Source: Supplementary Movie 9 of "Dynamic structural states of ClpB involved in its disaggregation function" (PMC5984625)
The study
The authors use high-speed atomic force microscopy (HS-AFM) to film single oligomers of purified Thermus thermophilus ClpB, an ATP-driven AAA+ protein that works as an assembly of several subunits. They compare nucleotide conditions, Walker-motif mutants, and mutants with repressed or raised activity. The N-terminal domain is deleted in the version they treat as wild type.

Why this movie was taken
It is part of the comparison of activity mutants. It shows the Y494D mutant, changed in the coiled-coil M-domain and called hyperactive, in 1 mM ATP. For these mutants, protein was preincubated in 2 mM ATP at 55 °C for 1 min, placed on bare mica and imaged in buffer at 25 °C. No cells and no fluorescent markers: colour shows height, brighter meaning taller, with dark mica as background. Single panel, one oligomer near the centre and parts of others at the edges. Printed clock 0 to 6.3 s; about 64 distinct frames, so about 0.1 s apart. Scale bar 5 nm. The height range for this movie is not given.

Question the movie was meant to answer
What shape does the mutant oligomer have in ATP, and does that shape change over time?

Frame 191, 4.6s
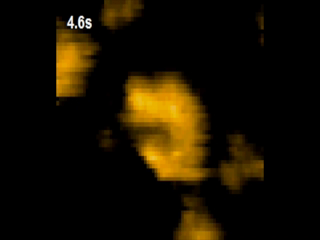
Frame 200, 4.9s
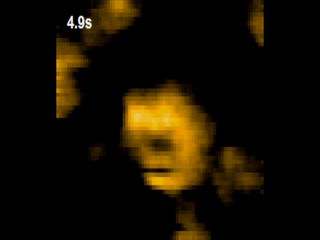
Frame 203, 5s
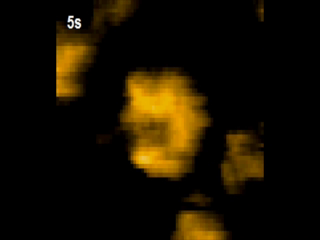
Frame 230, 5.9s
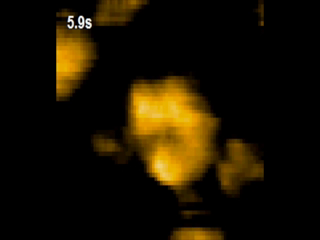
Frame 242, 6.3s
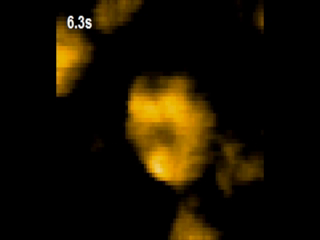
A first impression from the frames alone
Late ring has two height maxima on opposite sides of the hollow, which neither a single tilt nor a simple staircase spiral predicts. Seen: in several frames from 4.9 s, clearest at 5.9-6.3 s, the arm side and the lobe are both tall, the outer flank between them is intermediate and the former open side is lowest. Established geometry: tilting an even flat ring gives one high side and one low side, and a one-turn staircase gives one ramp and one step. Inference: two maxima suggest a twisted ring of two raised subunit groups, such as two half-spirals, perhaps with one weak junction at the open side. The notes leave spiral and tilted ring unresolved; this rim pattern could help separate them.

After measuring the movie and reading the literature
Late mutant ring is tall at two sides
In the last second or so of this movie one mutant ClpB assembly is tall at two roughly opposite places, a pattern the same paper already describes for the normal protein, but here it could equally be an open C shape with two tall sides and a low gap.

First, what is missing. Raw heights, retrace images, a feedback model and a second Y494D movie were not available, so whether the late ring is closed is untested, and everything below concerns one molecule.

Seen: the late oligomer is tall in two places. Over 14 images from 4.9 s the rim has a broad maximum on the arm side and a second on the lobe, their angular positions 120 to 195 degrees apart, with an intermediate outer flank and a very low former open side. Two-fold exceeds one-fold in the mean profile (76 v 59) but in only 9 of 14 images; the last five average 90 v 52. The arm is steady while the lobe rises after 5.7 s.

The measure also finds the pattern where the eye sees it: two-fold dominates in 69% and 88% of images of WT Movies 1 and 2, and in 44% and 22% of the mostly round Movies 4 and 5. The late maxima lie along the slow-scan axis, which counts against a purely structural cause; round WT rings show no such strong bias, but they come from other sessions.

Crude tip simulations support the negative half of the reader's inference: a tilted flat ring gives almost no two-fold signal. A simple spiral is only weakened, since a favourable tilt reaches r = 0.79.

The positive half is not established. A five-subunit C and a tilted twisted ring both reach 0.86. Against the C, its best model has too deep a gap (0.12 v 0.47 observed) and the half-spiral matches depth better. Against the half-spiral, the mean profile has little 180-degree self-similarity (0.09), and the old opening hardly rises above the hollow. Circularity passes the paper's cut-off only at low levels, where the plainly open early form passes too. The paper's own open form shows two peaks beside a gap. I put the open or barely closed C at 50% and half-spirals at 30%.

The paper already defines the two-protrusion ring in WT, models it as two trimers and separates it from the spiral by rim profile. It calls Movie 9 open and says distorted closed rings of Y494D would not be captured clearly. Later reconstructions reuse the class; cryo-EM of hyperactive K476C shows single-seam spirals.

What is left as new is modest: one mutant molecule, nearly closed, with an uneven two-maxima rim.

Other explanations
1) Twisted pair of half-spirals, tilted, one weak junction (the reader's reading): about 30%. For: best simulated r = 0.86, equal to the C form, with minimum/maximum 0.57-0.60 closer to the observed 0.47; resembles WT Movies 1 and 2. Against: 180-degree self-correlation 0.09 in the mean, per-image median 0.15, v median 0.52 in Movie 2; Movie 1 has only 0.27 with wide spread, so this does not exclude it. Both handednesses fit equally, so no spiral sense can be read. 2) One tilt of a flat closed ring: about 3%. Two-fold stays at or below 0.02 nm for tilts to 20 deg; best r 0.56. 3) One-turn spiral: about 8%. Untilted r 0.37-0.40; a 20 deg tilt raises it to 0.79; two-fold exceeds one-fold in 4% of cases. Weakened, not excluded. 4) Scan or tip effect as main cause: about 9%. Against my reading, the two-fold axis (94 deg) lies on the slow-scan axis and horizontal streaks are present. Round WT rings in Movies 4 and 5 show weak two-fold (29, 23) with no strong phase preference (R 0.27, 0.19), and Movies 1 and 2 have other axes (155, 142 deg); but those are other sessions, and no feedback model or retrace was available.

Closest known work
Nearest: PMC5984625 (source, opened): same rim test and same twisted-half-spiral class in WT, and an open form with two peaks; differs in not applying the test to Y494D. PMC8376356 (passages opened): 3D models from the same HS-AFM dataset, half-spiral described as a dimer of trimers; no Y494D passage was returned. PMC4023160 (passages opened): EM of E. coli hyperactive Y503D, asymmetric map less defined with mobile M-domains; no two-maxima ring in passages read. PMC6593972 and PMC6546751 (passages opened): hyperactive K476C forms single-seam right-handed spirals with casein and ATPgammaS. Left as new: one Y494D molecule with an uneven two-maxima rim while nearly closed.

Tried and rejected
Rejected: one tilt of a flat ring. Not decided: mirror versus rotation. Mirror about the gap axis gives r = 0.58 and best-axis mirror 0.63, but the best-axis mirror score is about 0.63-0.75 in every movie, round rings included, so it does not favour a C. Not decided: C versus half-spiral by simulation, equal best fits of 0.86. Tests that could not be run: raw heights in nm, trace against retrace, a feedback-lag model, atomic models, a second Y494D movie. The simulations used domes, few tilts and free rotation, so r ranks shapes and does not identify one.

